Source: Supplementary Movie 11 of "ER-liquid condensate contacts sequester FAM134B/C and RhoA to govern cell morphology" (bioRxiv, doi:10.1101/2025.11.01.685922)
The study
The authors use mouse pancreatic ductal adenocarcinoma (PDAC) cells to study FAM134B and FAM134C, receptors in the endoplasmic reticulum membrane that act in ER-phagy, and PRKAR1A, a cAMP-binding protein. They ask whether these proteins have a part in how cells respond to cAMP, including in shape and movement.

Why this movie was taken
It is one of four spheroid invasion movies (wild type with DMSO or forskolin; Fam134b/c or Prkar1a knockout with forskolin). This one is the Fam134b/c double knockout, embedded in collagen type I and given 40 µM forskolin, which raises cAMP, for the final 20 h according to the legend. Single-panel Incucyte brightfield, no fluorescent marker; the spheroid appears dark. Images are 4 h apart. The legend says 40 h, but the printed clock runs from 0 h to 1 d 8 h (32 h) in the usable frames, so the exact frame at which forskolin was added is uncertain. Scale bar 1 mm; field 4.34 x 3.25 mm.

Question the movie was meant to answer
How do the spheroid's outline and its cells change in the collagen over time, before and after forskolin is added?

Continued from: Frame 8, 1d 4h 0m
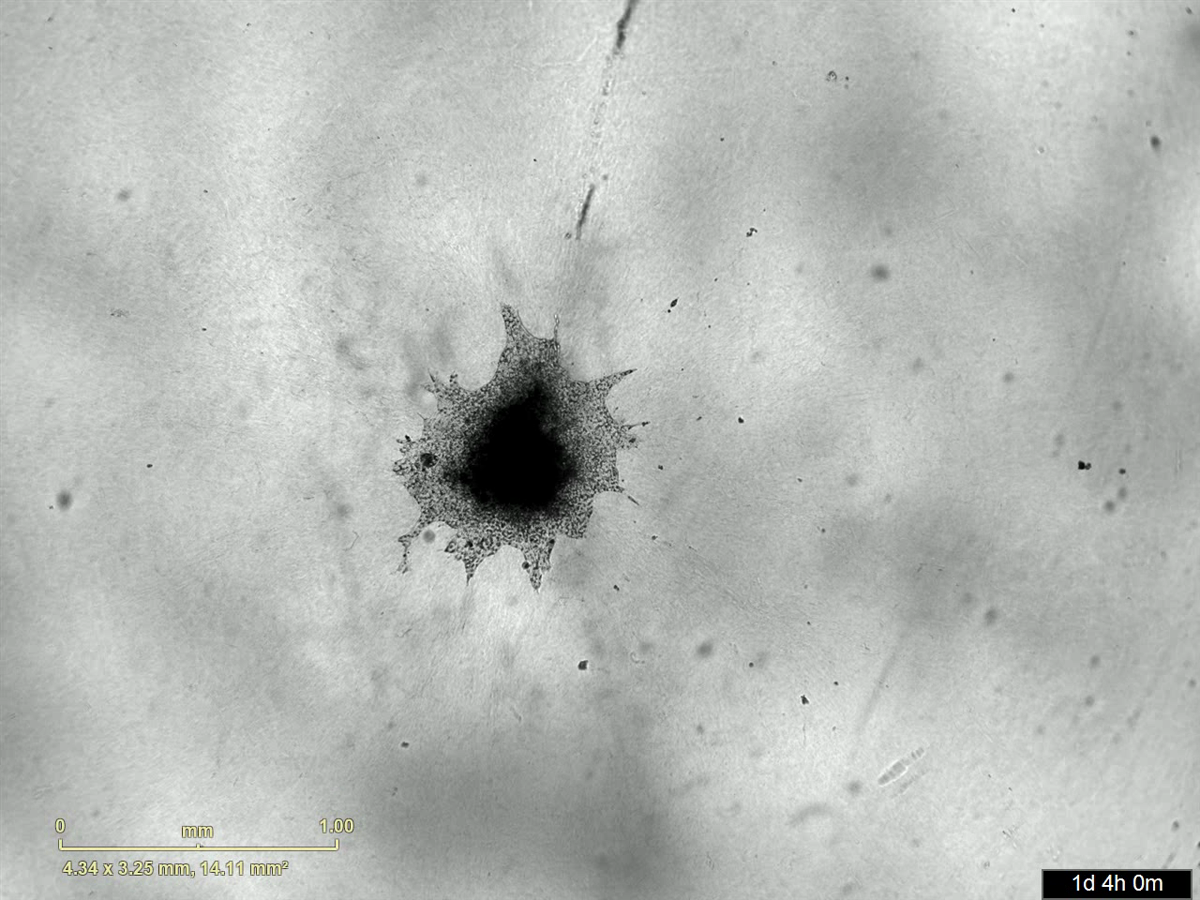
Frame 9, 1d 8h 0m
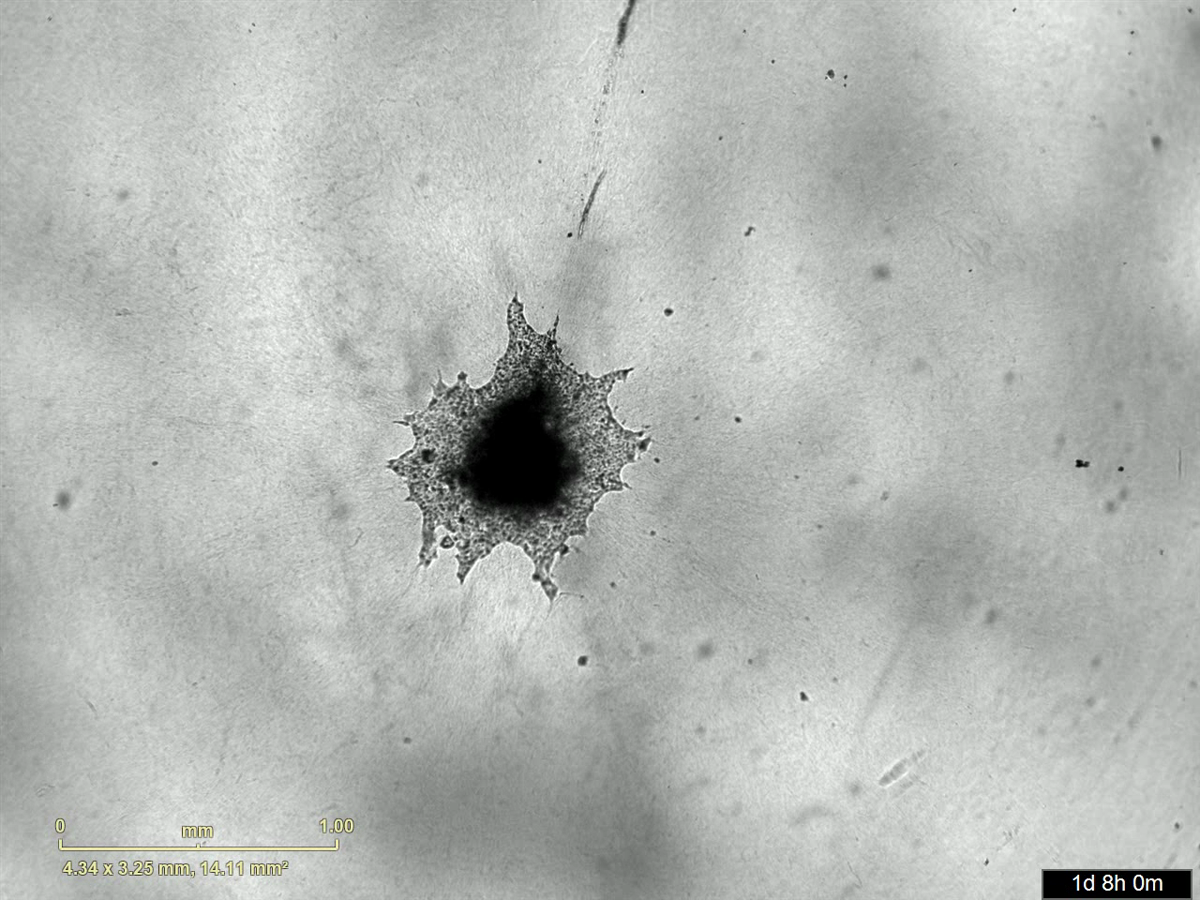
The knockout cells are still invading as a connected sheet, with followers now filling in around the leading tips. On the flank beneath the shoulder spike, the sheet edge advances by roughly 0.05 mm and meets the bodies ahead of it. The separate spindle below is gone, and a pointed tip lies close to its place. My earlier suggestion of single-cell escape is therefore weakened: those cells were probably attached or have been overtaken.

Individual fingers behave differently. The upper tongue lengthens by about 0.05 mm, and a basal point pushes out by about 0.07 mm as a narrow strand with a thicker tip. The shoulder spike stalls, and the slender finger beside the base thickens and swings inward, perhaps as its grip slips. Smooth arcs still suggest tension between anchored leaders, though changed focus sharpens the edge.

The distant spindle lengthens, while the satellite that had elongated now looks round, so its grip may have loosened. Gel bodies converge by only about 0.01 mm, the weakest pull since the gel settled. After up to about 12 h of forskolin, cohesive protrusion persists; whether losing both receptors enables this needs the wild-type comparison.

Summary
Cancer cells lacking FAM134B and FAM134C balance three forces: adhesion to neighbours, actomyosin contraction, and traction on collagen. From 0 to 8 h contraction dominated. The loose, three-armed aggregate shrank from about 0.8 to 0.55 mm and its lobes fused, while bodies in the gel moved toward it. At 12 h the rim became grainy and compaction stopped, though the gel was still drawn in, by about 0.13 mm in 4 h. By 16 h a connected, semi-transparent sheet surrounded the opaque core, probably as cells left the mass; the core did not shrink in outline until after 20 h. Between 12 and 20 h the gel turned one way and back, probably passively, and net contraction became small. From 24 h the sheet gathered into multicellular fingers separated by smooth arcs, as if leaders gripped the matrix while the edge between them stayed tense. By 32 h the sheet and its tips spanned about 0.95 by 1.1 mm. Individual fingers grew, stalled, drew back or swung sideways, but cohesion held. Forskolin should raise cAMP and release PKA from PRKAR1A, but neither step is visible here.

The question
The movie answers the outline question clearly: the mass compacts (0–8 h), forms a continuous sheet (12–20 h), then bears pointed fingers (24–32 h). Cell shape is answered only partly. Satellite cells elongate, but cells within the core and sheet cannot be traced, and no single-cell escape is confirmed.

The recording's clock runs on to 40 h, so the legend's final 20 h puts forskolin at about 20 h. Compaction and most spreading come first: the outlined area doubles from about 0.24 to 0.49 mm² between 12 and 20 h, then grows only to about 0.6 mm² by 32 h and little more by 40 h. Spreading slows after the expected addition without retraction or scattering, but sheets may slow by themselves.

The companion movies add contrast. The wild type in DMSO spreads later, as broad attached fronds. The wild type given forskolin sheds many separate cells, and the Prkar1a knockout forms a sheet with a few loose cells and chains. The double knockout thus looks more cohesive than wild type under forskolin. However, wild-type cells already disperse by 16 h, so either forskolin came earlier or those spheroids differed beforehand. Each condition is one spheroid, and no knockout given DMSO is shown. In other PDAC cells, cAMP inhibits migration through PKA (PMC3898478), which neither spheroid given forskolin makes obvious.

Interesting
First, the clump's pull may guide distant cells. Gel bodies up to 2 mm away converged by 8 h, and satellite cells lay along apparently aligned collagen by 16 h. I am sure of the convergence, less of its source or the guidance: in glioblastoma spheroids, surface tension and fluid flow also draw in collagen before cells migrate (PMC11069407). Fibre reflectance imaging with beads, plus blebbistatin or laser cuts between clump and satellites, would test it.

Second, the change from compaction to spreading between 8 and 16 h resembles tissue wetting, in which matrix adhesion overtakes cell-cell cohesion. The change is clear; the cause is a guess. The thin sheet may instead follow a gel or plate interface. Confocal z-stacks, integrin or E-cadherin blocking, and a precise forskolin time would separate these.

Third, many tips stand around the edge by 32 h, separated by arcs, suggesting that tension or neighbour inhibition limits leader number. I am moderately confident of the pattern, not the mechanism. Sparse labelling, laser ablation of a leader and ROCK inhibition could test it.

